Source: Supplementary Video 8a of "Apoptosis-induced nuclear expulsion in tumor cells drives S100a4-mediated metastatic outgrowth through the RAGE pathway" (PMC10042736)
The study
The authors treat cultured tumour cells with various cell death-inducing drugs, follow the chromatin of single cells by time-lapse imaging, and ask whether material from dying tumour cells affects living ones.

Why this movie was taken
It is one of three movies testing BH3-mimetic drugs, used as canonical inducers of apoptosis. 4T1 mouse breast cancer cells, kept under starved (serum-free) conditions, are treated with navitoclax, a BCL-2 inhibitor; the dose for this movie is not stated. Green is H2B-GFP, a histone fusion that marks chromatin; it is overlaid on a grey transmitted-light image. Single panel, one field. The printed clock runs from 00:00 to 37:12 over 187 frames, 12 clock units apart; no units are printed, but it is most likely hours:minutes (12 min per frame). Scale bar 50 µm.

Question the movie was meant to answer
What happens to the chromatin and the shape of the cells over time under navitoclax, and when?

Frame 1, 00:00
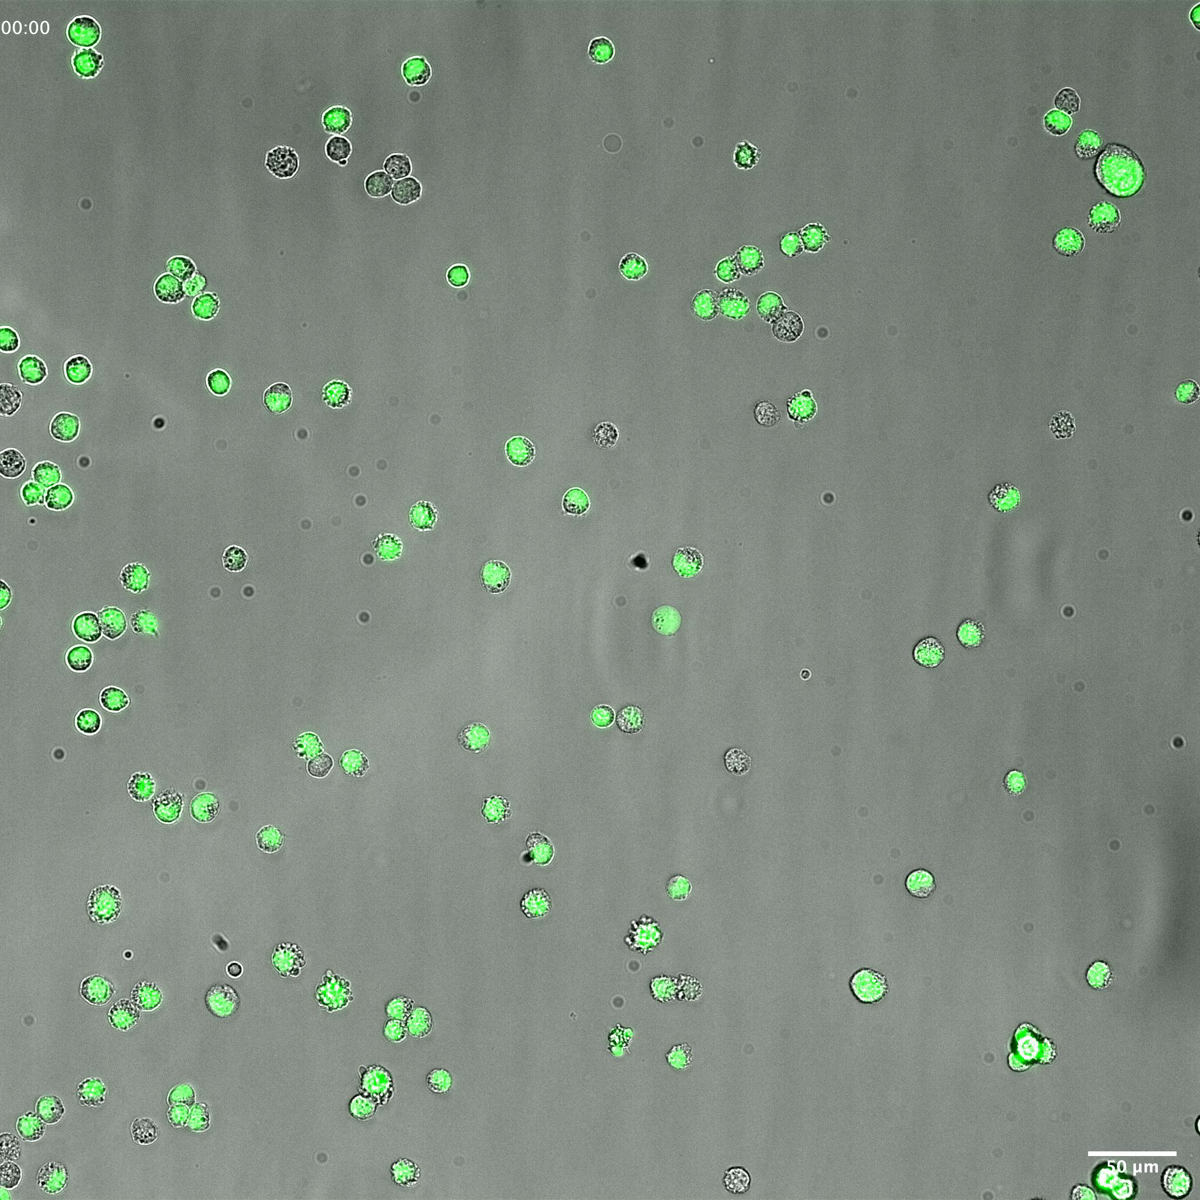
These are 4T1 mouse mammary carcinoma cells, whose survival depends on BCL-2-family proteins holding BAX and BAK in check at the mitochondria. Navitoclax occupies the groove of BCL-2, BCL-XL and BCL-w, but largely spares MCL-1. In other cells this frees BH3-only proteins such as BIM, so that BAX and BAK permeabilise the outer mitochondrial membrane, cytochrome c escapes and caspases fire. Caspases then drive blebbing through ROCK1 and cut DNA through the nuclease CAD. Serum withdrawal probably lowers the threshold by removing survival signals. H2B-GFP will show whether chromatin condenses, fragments, or later swells and spills out as membranes fail.

At the start, nearly all the cells are round and unspread, singly or in small clusters, although 4T1 is normally adherent; they were probably plated recently or are poorly attached, so roundness alone is not evidence of death. In most, chromatin still forms one broad, often off-centre nucleus. A minority show no detectable H2B-GFP, so their chromatin cannot be followed. One outsized cell with a huge nucleus is probably polyploid. Many surfaces are grainy or knobbly, and a few cells bleb strongly, so some may already be stressed or dying. One cell has diffuse signal across its whole body, possibly a dead cell with decondensed chromatin. There is no synchronous apoptosis yet.

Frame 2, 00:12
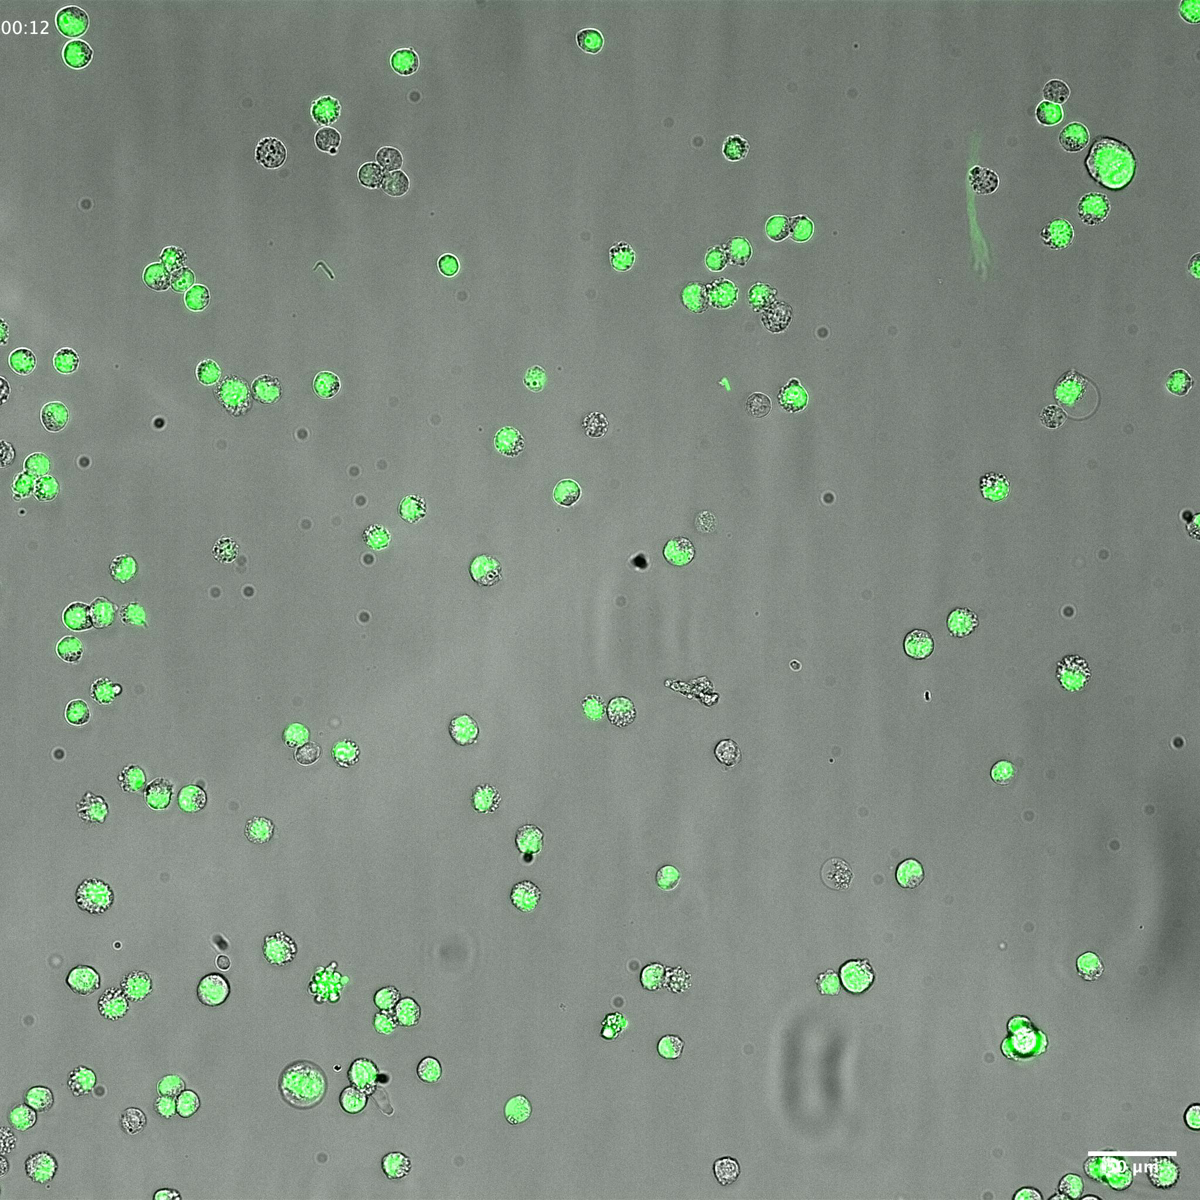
The cells are still settling and attaching weakly, and there is no population-wide death response yet. Several newcomers have drifted in among the resident cells, while the cell with diffuse H2B-GFP has left. This supports recent plating. The largest newcomer is swollen, with a pale rim standing well clear of its speckled chromatin, so it was probably already dead or dying before the movie began.

Surface blebbing now looks less specific to death than I suggested: some knobbly cells have smoothed while others have roughened, and most keep broad nuclei. Reversible blebbing probably reflects actomyosin squeezing a weakly anchored cortex, as in other detached cells.

One already strongly blebbing cell, by contrast, has progressed: its outline has broken further into lobes, and bright H2B-GFP clumps reach into them, consistent with late apoptosis and chromatin packaging. It was already advanced at the start, so navitoclax need not be the cause.

A newly arrived cell carries a clear membrane balloon, suggesting a failing membrane or cortex. A faint H2B-GFP strand lies beside an unlabelled cell, probably chromatin from a cell that died earlier; its release was not seen.

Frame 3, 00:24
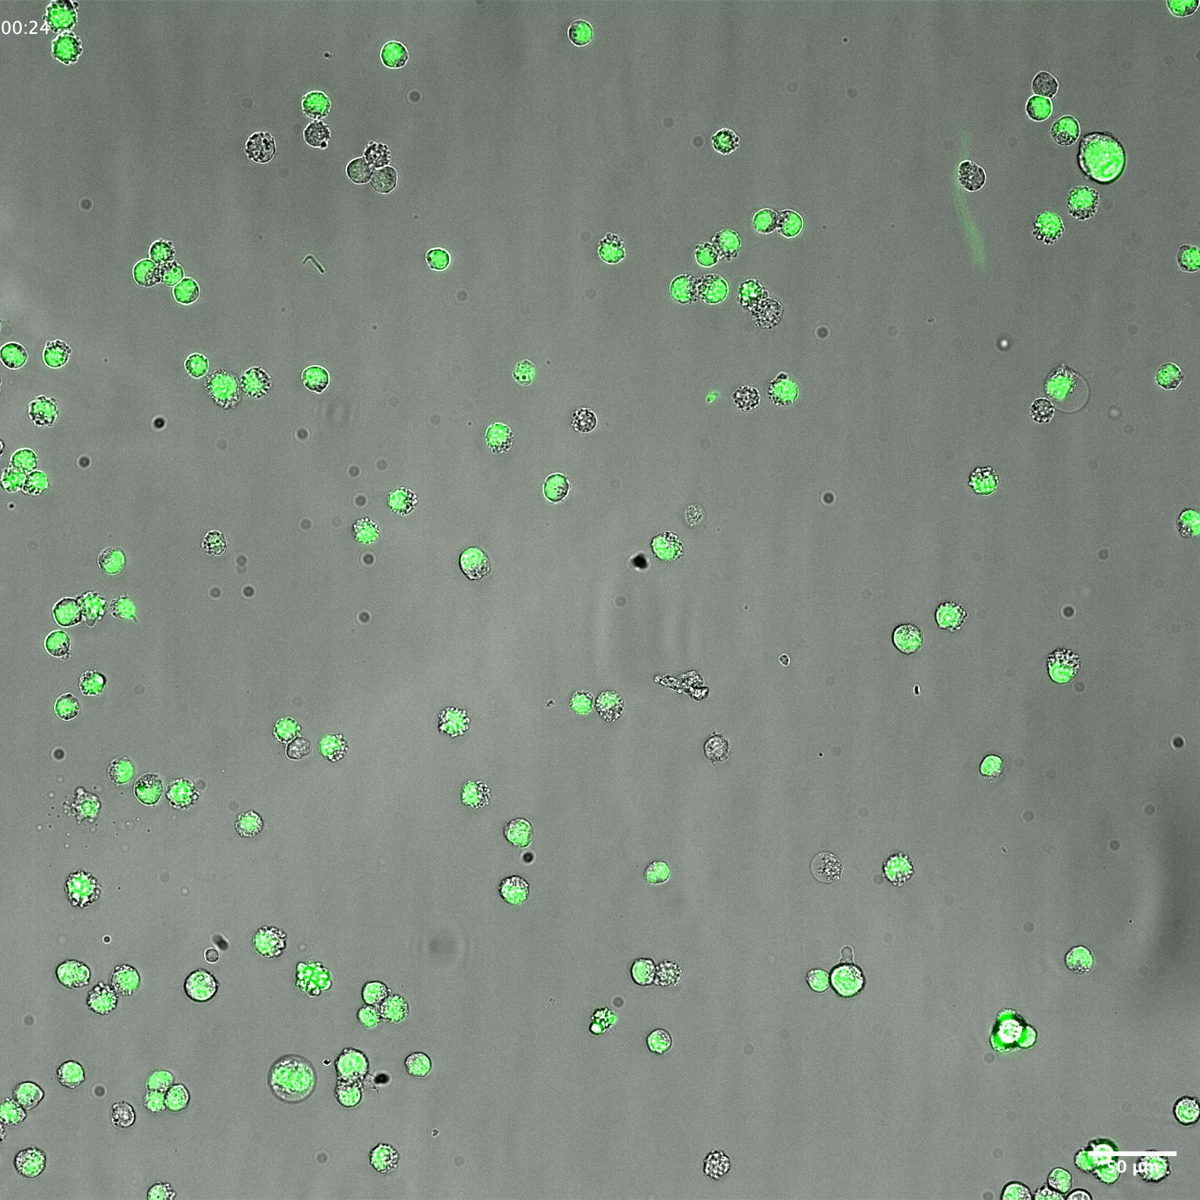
Active blebbing is spreading through part of the population, but the response is still not synchronous. Several cells that were smooth 12 minutes ago are now densely knobbed, and in a few, H2B-GFP has changed from a broad nucleus to brighter, uneven clumps. That could be early caspase-driven condensation, with ROCK1 driving the blebs, or contraction folding an intact nucleus. Since a few other cells have smoothed, reversible blebbing still explains much of this.

One already ragged cell has broken down: its outline is looser and small particles lacking H2B-GFP surround it, while its chromatin stays in the remnant. It is probably shedding cytoplasmic fragments rather than nuclear material. The late-apoptotic cell keeps its bright clumps, though its lobes have drawn in, so packaging is not simply outward. A large, smooth cell has pushed out a single clear bleb without visible chromatin change, and the earlier balloon persists.

Most cells keep their relative positions while shifting together, so they have largely settled; this weakens the idea of free drifting.

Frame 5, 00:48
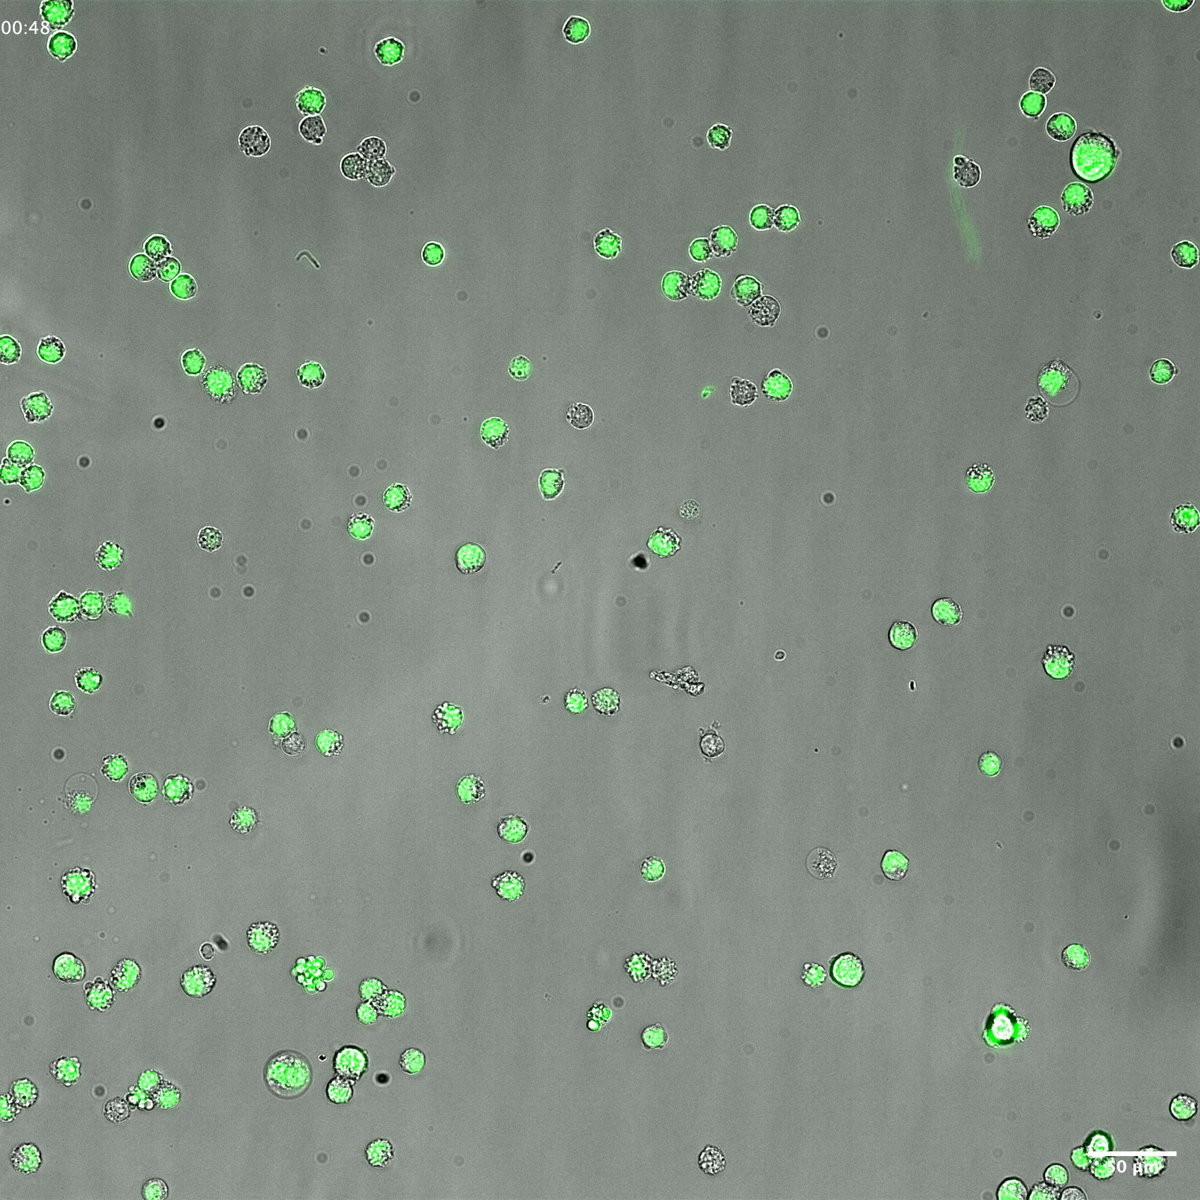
One cell has now entered overt apoptosis. In a small cluster near the lower edge, a cell that was smooth with a broad nucleus has broken into rounded, H2B-GFP-bright pieces within 24 minutes. Its contractile cortex is probably dividing the cell while caspase-driven condensation breaks up the chromatin. The earlier late-apoptotic cell has opened into a grape-like cluster of chromatin-filled beads, so despite its brief drawing-in, its chromatin is being packaged into apoptotic bodies.

The ragged cell took another course: by 00:36 it had swollen a clear membrane balloon, with its chromatin left in a small remnant at one side. This suggests water entry after the cortex or membrane failed, probably secondary necrosis; chromatin release is not seen.

Elsewhere, blebbing still reverses. The large cell has withdrawn its single bleb, and a cell with clumped H2B-GFP has regained a smooth outline and broad nucleus, favouring folding over committed condensation there. Most nuclei remain broad, so death is asynchronous.

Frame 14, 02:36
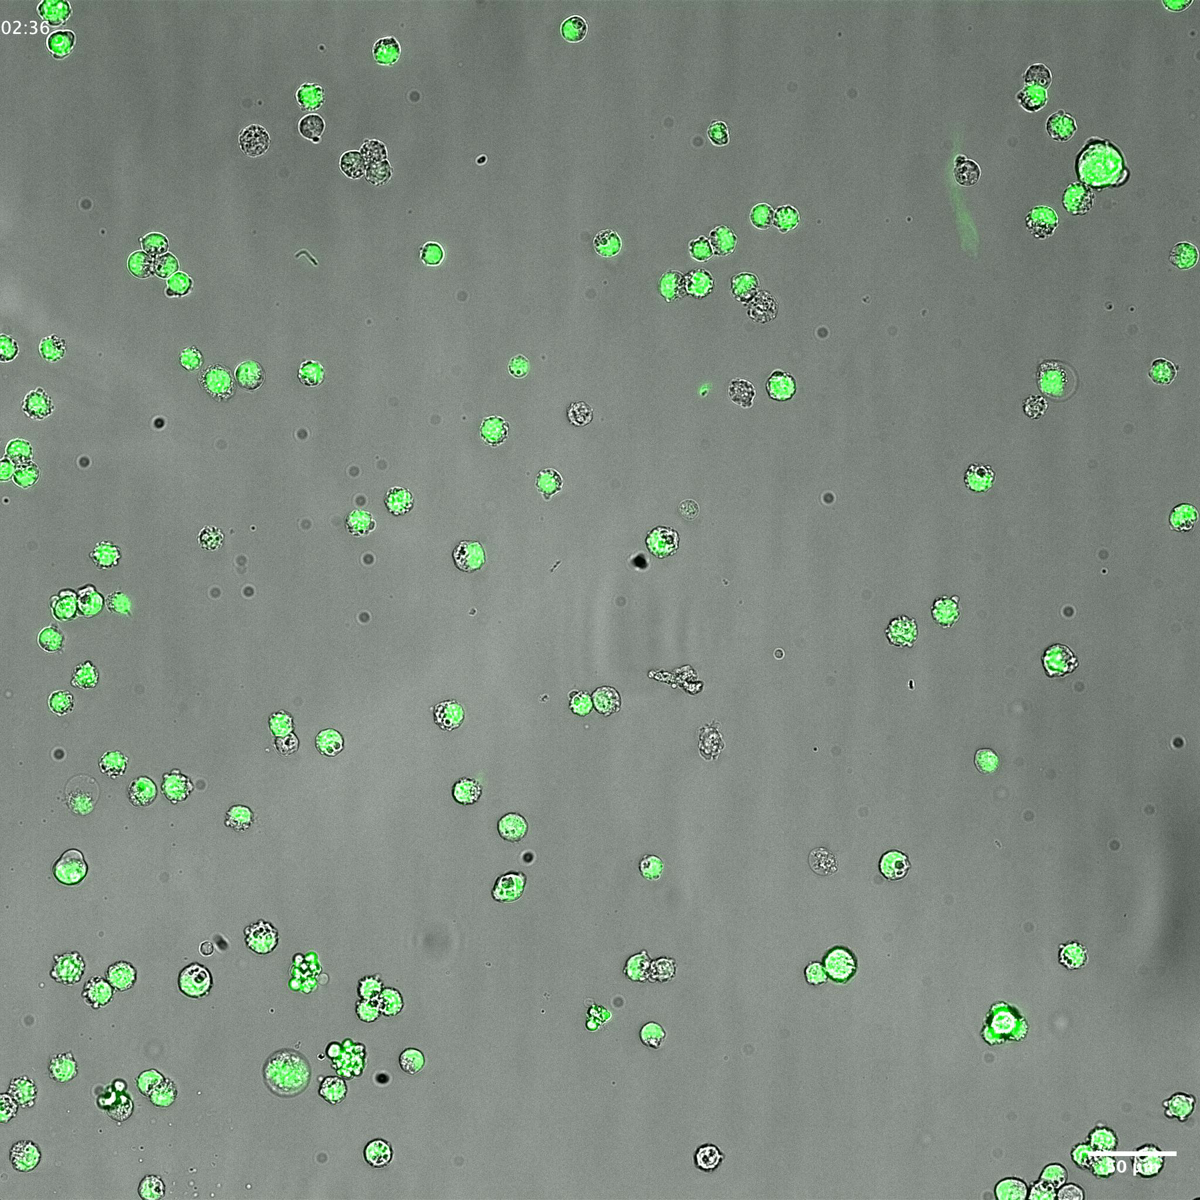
Apoptosis is still claiming single cells, and its execution phase is fast. Beside the swollen cell at lower left, a smooth, bright cell stayed intact until 01:12, was breaking up by 01:24, stretched into rough lobes by 01:36 and was a grape-like cluster of H2B-GFP-bright bodies by 02:00. Such an abrupt switch fits a caspase burst, with actomyosin tearing the cell apart as chromatin fragments. Cells probably cross the mitochondrial threshold at different times. The two earlier fragmented cells still retain bright chromatin, so their bodies have not obviously leaked.

Other cells remain reversible. One heavily lobed cell smoothed by 01:12, regaining a broad nucleus, and then carried a clear bleb whose position around the cell kept changing, implying a living, contractile cortex. The probably polyploid cell is also bulging again.

Several cells now contain clear, vacuole-like compartments, some displacing the nucleus, possibly through fluid uptake or membrane stress. The ballooned remnants have changed little, and most nuclei remain broad.

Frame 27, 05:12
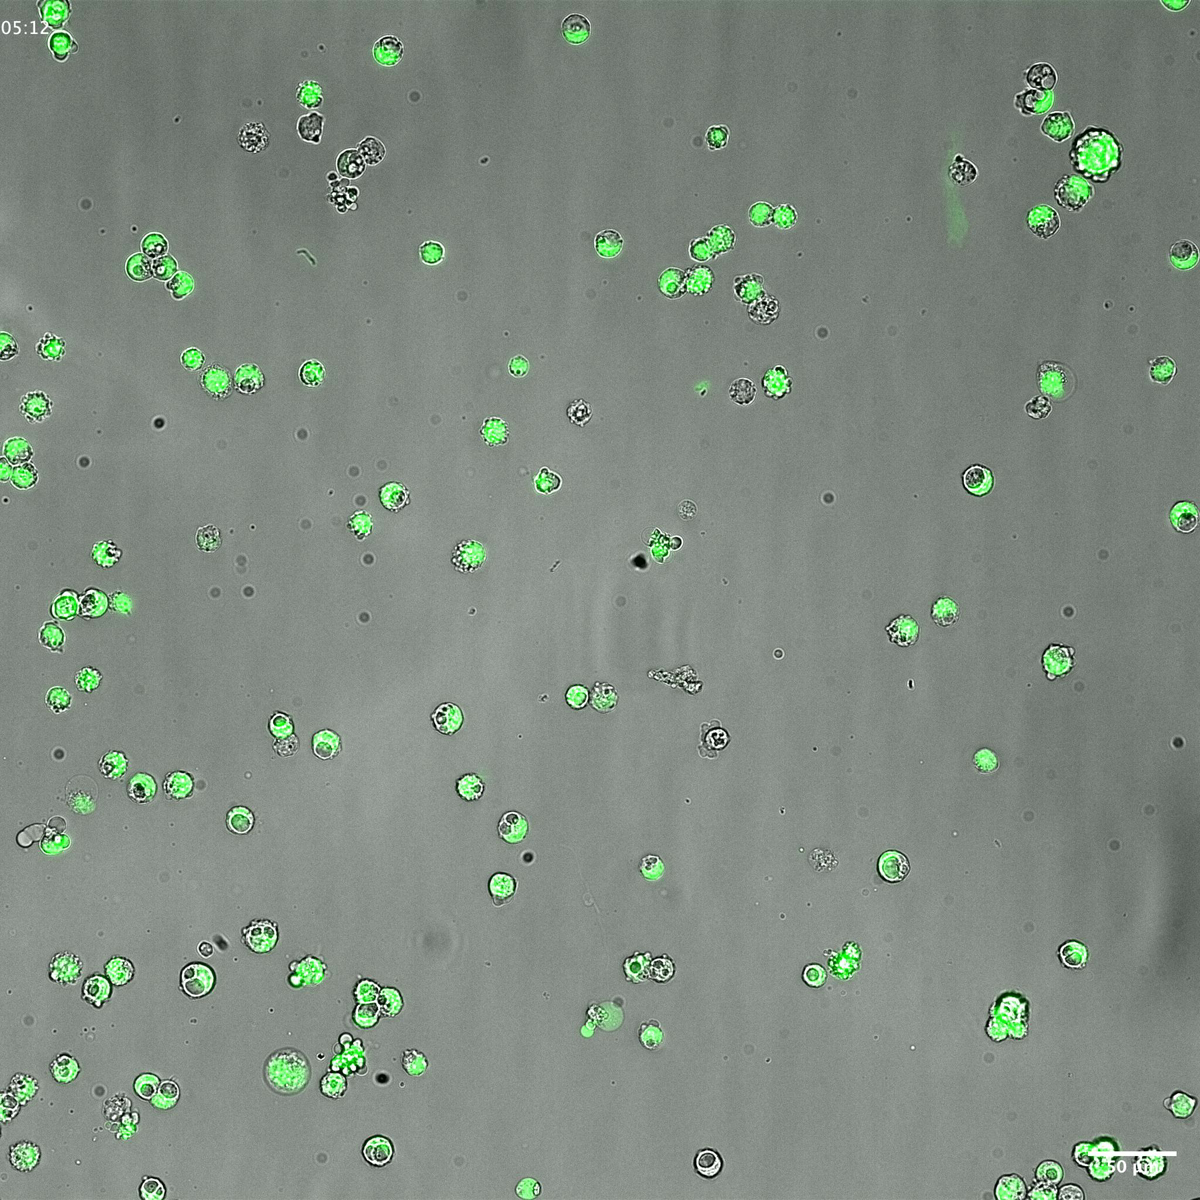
One apoptotic cluster now throws its chromatin out of the cell. The small lower-centre cell, already in compact H2B-GFP-bright pieces at the start, still holds them at 03:12; by 03:24 a smooth balloon evenly filled with H2B-GFP stands beside a grainy, nearly unlabelled remnant, and it persists to 05:12. So abrupt a transfer fits chromatin decondensing and bursting from the nucleus. Apoptosis of other tumour cells drives such nuclear expulsion through the histone-citrullinating enzyme Padi4 (PMC12317086); passive necrotic swelling is the alternative, and H2B-GFP cannot show whether DNA goes with the histone.

Break-up itself remains asynchronous. The large, smooth cell at lower right was intact at 03:00 but a cluster of bright bodies by 03:24. The cell with the shifting clear bleb was intact until 04:48, then broke into clear balloons and bright chromatin by 05:12, so its motile cortex did not mean lasting survival. A cell with little H2B-GFP has also beaded, showing that execution does not depend on the reporter.

Vacuolation is now the commonest change among cells that have not fragmented: clear, round compartments press the nucleus into a crescent, and in one lower-left cell several give way to one, probably by fusion. Macropinosomes, swollen endosomes or ER are possible sources.

